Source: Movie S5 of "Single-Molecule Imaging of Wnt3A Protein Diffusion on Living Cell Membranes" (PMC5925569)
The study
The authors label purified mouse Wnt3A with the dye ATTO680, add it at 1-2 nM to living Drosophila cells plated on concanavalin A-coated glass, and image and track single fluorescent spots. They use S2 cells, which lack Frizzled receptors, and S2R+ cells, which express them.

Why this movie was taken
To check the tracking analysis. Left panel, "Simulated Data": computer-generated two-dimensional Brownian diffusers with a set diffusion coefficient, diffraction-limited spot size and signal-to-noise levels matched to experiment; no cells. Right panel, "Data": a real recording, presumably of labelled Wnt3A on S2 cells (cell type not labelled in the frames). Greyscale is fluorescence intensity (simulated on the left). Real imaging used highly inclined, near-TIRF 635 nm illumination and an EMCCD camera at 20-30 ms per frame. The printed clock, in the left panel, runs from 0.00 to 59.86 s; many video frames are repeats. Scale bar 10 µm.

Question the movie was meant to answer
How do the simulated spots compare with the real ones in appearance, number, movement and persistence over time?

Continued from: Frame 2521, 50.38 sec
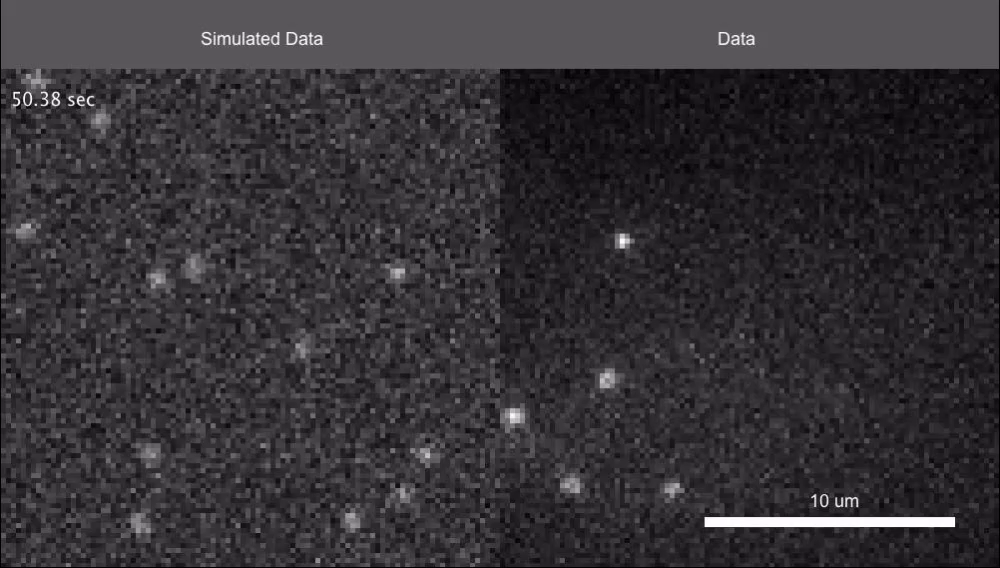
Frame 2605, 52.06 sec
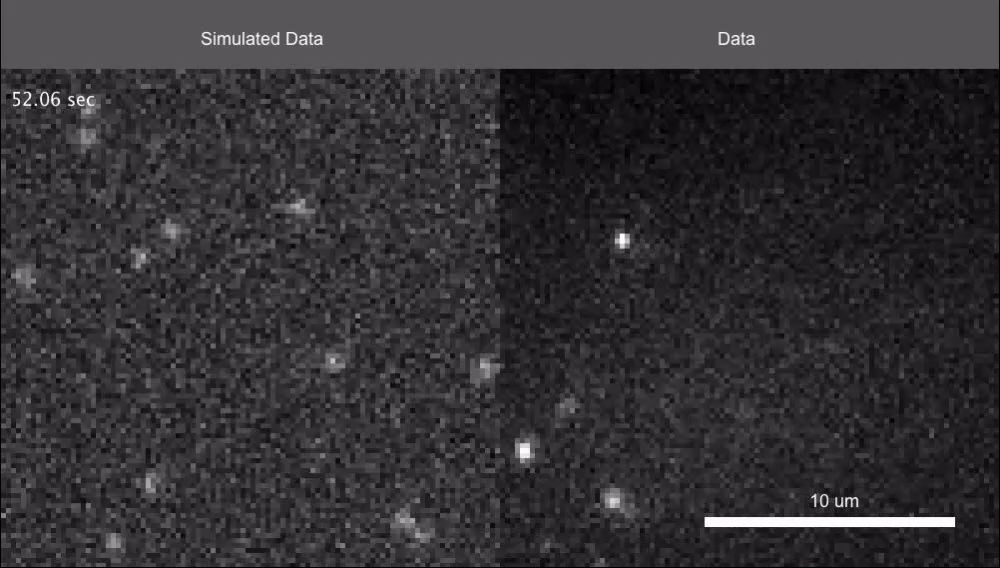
Wnt3A keeps turning over around one particle that stays anchored. The particle in the darker upper region, beneath the cell body, holds its position and brightness through 52.06 s, over 5 s in all, while the clear mobile particles still visible at 50.52 s are almost all gone by 50.64 s. The coincidence looks like one event, but mobile ligand is short-lived: at 0.12 s spacing a clear track lasts about 0.3 s on average, as a lower limit because a dim moment ends it. Several such particles will often be lost together by chance, and near-empty moments are no commoner than independent arrivals and losses predict. The haze and the anchored particle barely change, so nothing here calls for the membrane lifting out of focus, though a small local lift cannot be excluded. Release, bleaching or blinking of separate ligands is enough.

A dim particle left of the scale bar, near where one was lost, is present by 50.98 s. It can be followed plausibly to 52.06 s, drifting about 2 µm in short steps and brightening, with a diffusion coefficient near 0.5 µm²/s. A bright one seen at 51.24 s is missing at 51.36 s, with another about 1 µm away by 51.84 s, so blinking or replacement also operates.

About ten simulated diffusers persist; two coincide brightly at 51.82 s, then separate.

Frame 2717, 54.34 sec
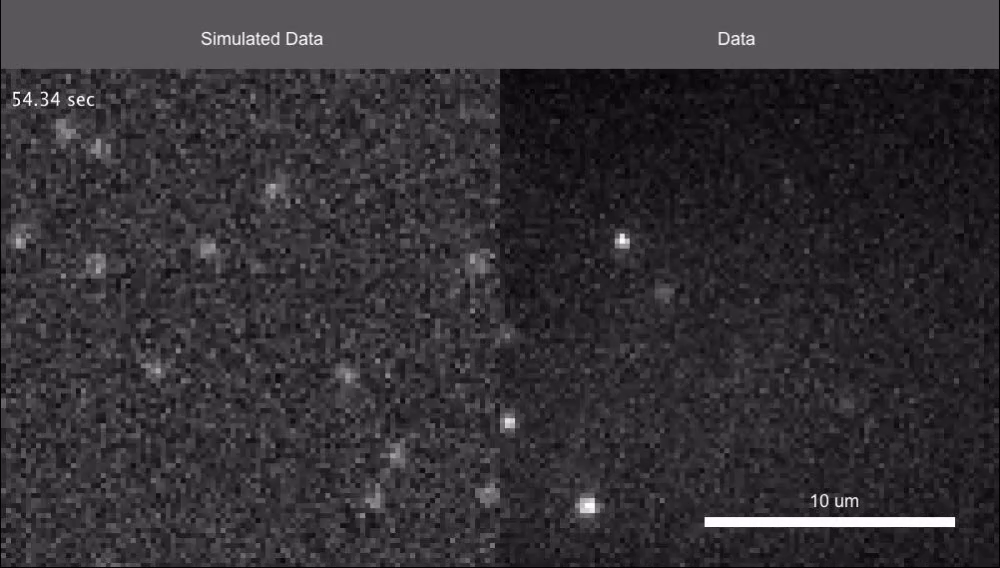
Mobile Wnt3A is lost and replenished again around the anchored particle, which stays within about 0.2 µm beneath the cell body and has now been held for roughly 7.4 s. The clear mobile particles present at 52.42 s are reduced to faint smears by 52.80 s, and a clear one is back by 52.92 s. With so few, short-lived ligands, independent release, bleaching or blinking produces such gaps by chance, so no shared cause is needed.

Two bright neighbours stand near the side edge from 53.52 s. If each is one particle, they stay about 1.4 to 2.1 µm apart while both move, with diffusion coefficients near 0.7 µm²/s, in line with loose membrane contact. Neither a tight complex nor a steady separation is evident: one is missing from 54.12 s, while its neighbour can be followed to 54.24 s, so they are lost independently. A very bright particle low in the field wanders about 1.7 µm from 53.64 to 54.12 s and part of the way back by 54.34 s, so it is mobile, not confined, despite its brightness.

Ten or more simulated diffusers persist; two overlap at 53.14 s and separate, without any loss.

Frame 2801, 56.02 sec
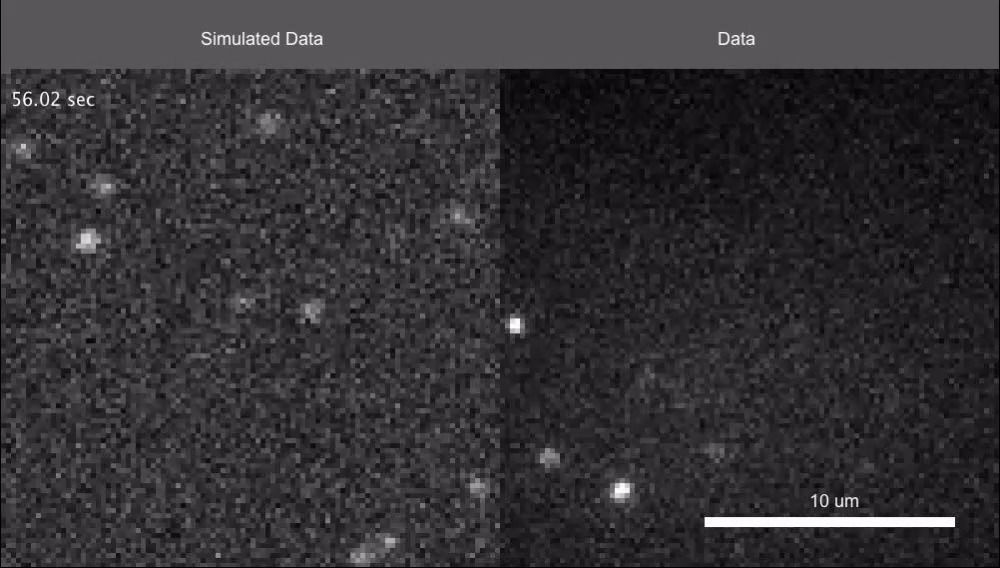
Wnt3A's long-held particle finally loses its signal abruptly, while neighbouring ligands remain visible. The particle beneath the cell body stays in place and bright through 55.32 s, about 8.4 s in all, then is absent from 55.44 to 56.02 s. Sharp spots elsewhere argue against a general focus or illumination loss. The single visible drop fits release or one dye bleaching; a long dark state remains possible, and nothing here requires several dyes.

The very bright lower particle gives way by 54.84 s to two neighbours about 1 µm apart, each roughly half as bright, which stay distinct for about 0.4 s. By 55.80 s one particle in the same area is at full brightness again. A pair of ligands separating and perhaps meeting again would explain the halves, but a third ligand had arrived about 2.5 µm away at 54.72 s and then mixed with them, so blinking or replacement could do the same. Near the side edge, a faint spot at 55.56 to 55.68 s is dark at 55.80 and 55.92 s, then flashes brightly in the same place at 56.04 s, more like a held, blinking ligand or a reused sticky site than steady settling.

About ten simulated diffusers persist; two converge into one brighter spot without binding.

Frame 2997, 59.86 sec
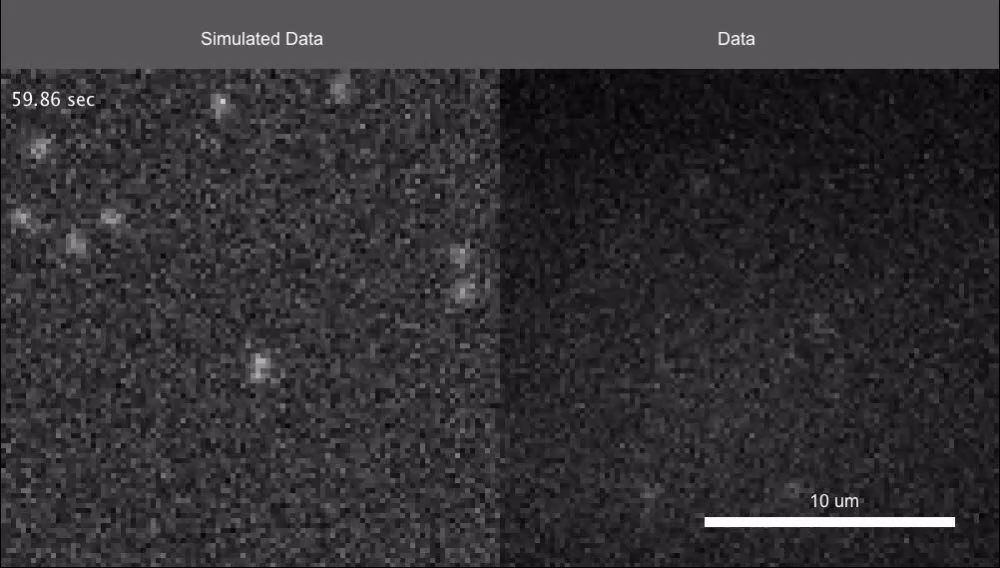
Wnt3A ends the movie as it has mostly behaved, wandering on the S2 cell surface and then dropping from view. The bright lower particle can be followed to 56.76 s, is missed at 56.88 s, and a particle about 0.9 µm away continues from 57.00 to 57.72 s, moving about 1.5 µm; both stretches give a diffusion coefficient near 0.4 µm²/s, so they may be one ligand that blinked. Every clear spot is gone by 57.84 s. One new particle wanders from 58.08 to 58.68 s at a similar rate, joined by two more at 58.44 s. By 59.28 s a bright one lies more than 2 µm from where the lower particle was lost, so it is more likely a new arrival. Only faint signals remain at 59.86 s. Such gaps are about as frequent as chance allows when a few short-lived ligands turn over independently, so no membrane lifting is needed. No bright particle returns to the upper region, favouring release or bleaching of the long-held ligand over a short blink.

About nine to eleven simulated diffusers persist, with pairs splitting and merging. Overall, they match the real spots' approximate size and wandering, but not their lower, fluctuating number, unequal brightness, turnover or anchoring.

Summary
Wnt3A is a lipid-bearing ligand that associates with membranes. A companion movie of the same recording labels the cells S2, which lack Frizzled. There it probably alternates between solution, loose mobile contact and occasional tight retention. Clear mobile particles averaged two to three at a time, from none (20.02 s) to seven, with no progressive decline, so new ligand must replace what is lost. Most new spots appear well inside the field, consistent with landing from solution, though blinking and refocusing contribute.

Particles that could be followed wandered at about 0.2 to 1 µm²/s, 0.5 on average (2.28 to 4.56, 42.72 to 44.40, 49.56 to 50.38 s). Others stayed within about 0.2 µm: a central one from 30.36 to 42.6 s, a dim one at the cell margin from 31.80 to 44.88 s and one beneath the cell body from 46.92 to 55.32 s. Mobile ligand stayed within the cell's outline, but pinned ligand also appeared outside it, where sticking to the glass is the likeliest cause. For the others, proteoglycan binding or membrane confinement remain possible. Losses may reflect release, bleaching or dark states, which these frames cannot separate. Meanwhile, the simulated Brownian diffusers wandered and overlapped without binding.

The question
The movie answers this largely. Mobile real spots and simulated ones are similar in size (simulated about 10% broader; pinned real spots narrower still) and move alike: mean-square displacement rises almost in proportion to time in both, giving about 0.5 µm²/s real and 0.6 simulated by the printed bar. They differ in number: usually nine to thirteen simulated spots, against one to eight real ones above the same noise threshold. Real brightness is far more unequal, and the real background is uneven (46.06 s). Simulated spots persist except when they cross the edge or overlap; a clear real track typically lasts a few tenths of a second, yet a few stay pinned for 8 to 13 s. The companion movie's scale bar would make distances about 20% shorter and these coefficients about a third lower, and the movie alone cannot show whether tracking recovers the set diffusion coefficient.

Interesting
1. Wnt3A was held at small sites, some reused: one beneath the cell body emptied and refilled (32.40 to 40.7 s), and one about 1 µm beyond the cell margin blinked on and off (46.06 to 47.74 s). Another companion movie shows heat-inactivated Wnt3A as mostly immobile spots, many away from the rounded cell, so pinning does not by itself report specific binding. Pinning is certain; its cause on the cell is not. Test with heparinase, cell-free coated glass and dye-only controls.

2. Mobile particles sometimes disappeared together around a persistent anchored one (48.60 to 48.96, 50.52 to 50.64 and 52.44 to 52.80 s). This looks coordinated, but such losses occur about as often as when track lifetimes are shuffled, and empty moments are no commoner than chance predicts. Independent turnover is therefore sufficient. Faster sampling with a membrane dye would test for any real membrane lifting.

3. Brightness changed in steps. The central pinned particle dropped to about half, recovered, then fell to a third before vanishing (33.5 to 42.7 s), and a bright mobile particle gave way to two of half its brightness (54.84 s). Several dyes per particle, or small Wnt3A clusters, could explain both, with moderate confidence for the first and low for the second. Test with two-colour Wnt3A co-tracking, stepwise bleaching and dye-to-protein measurements.

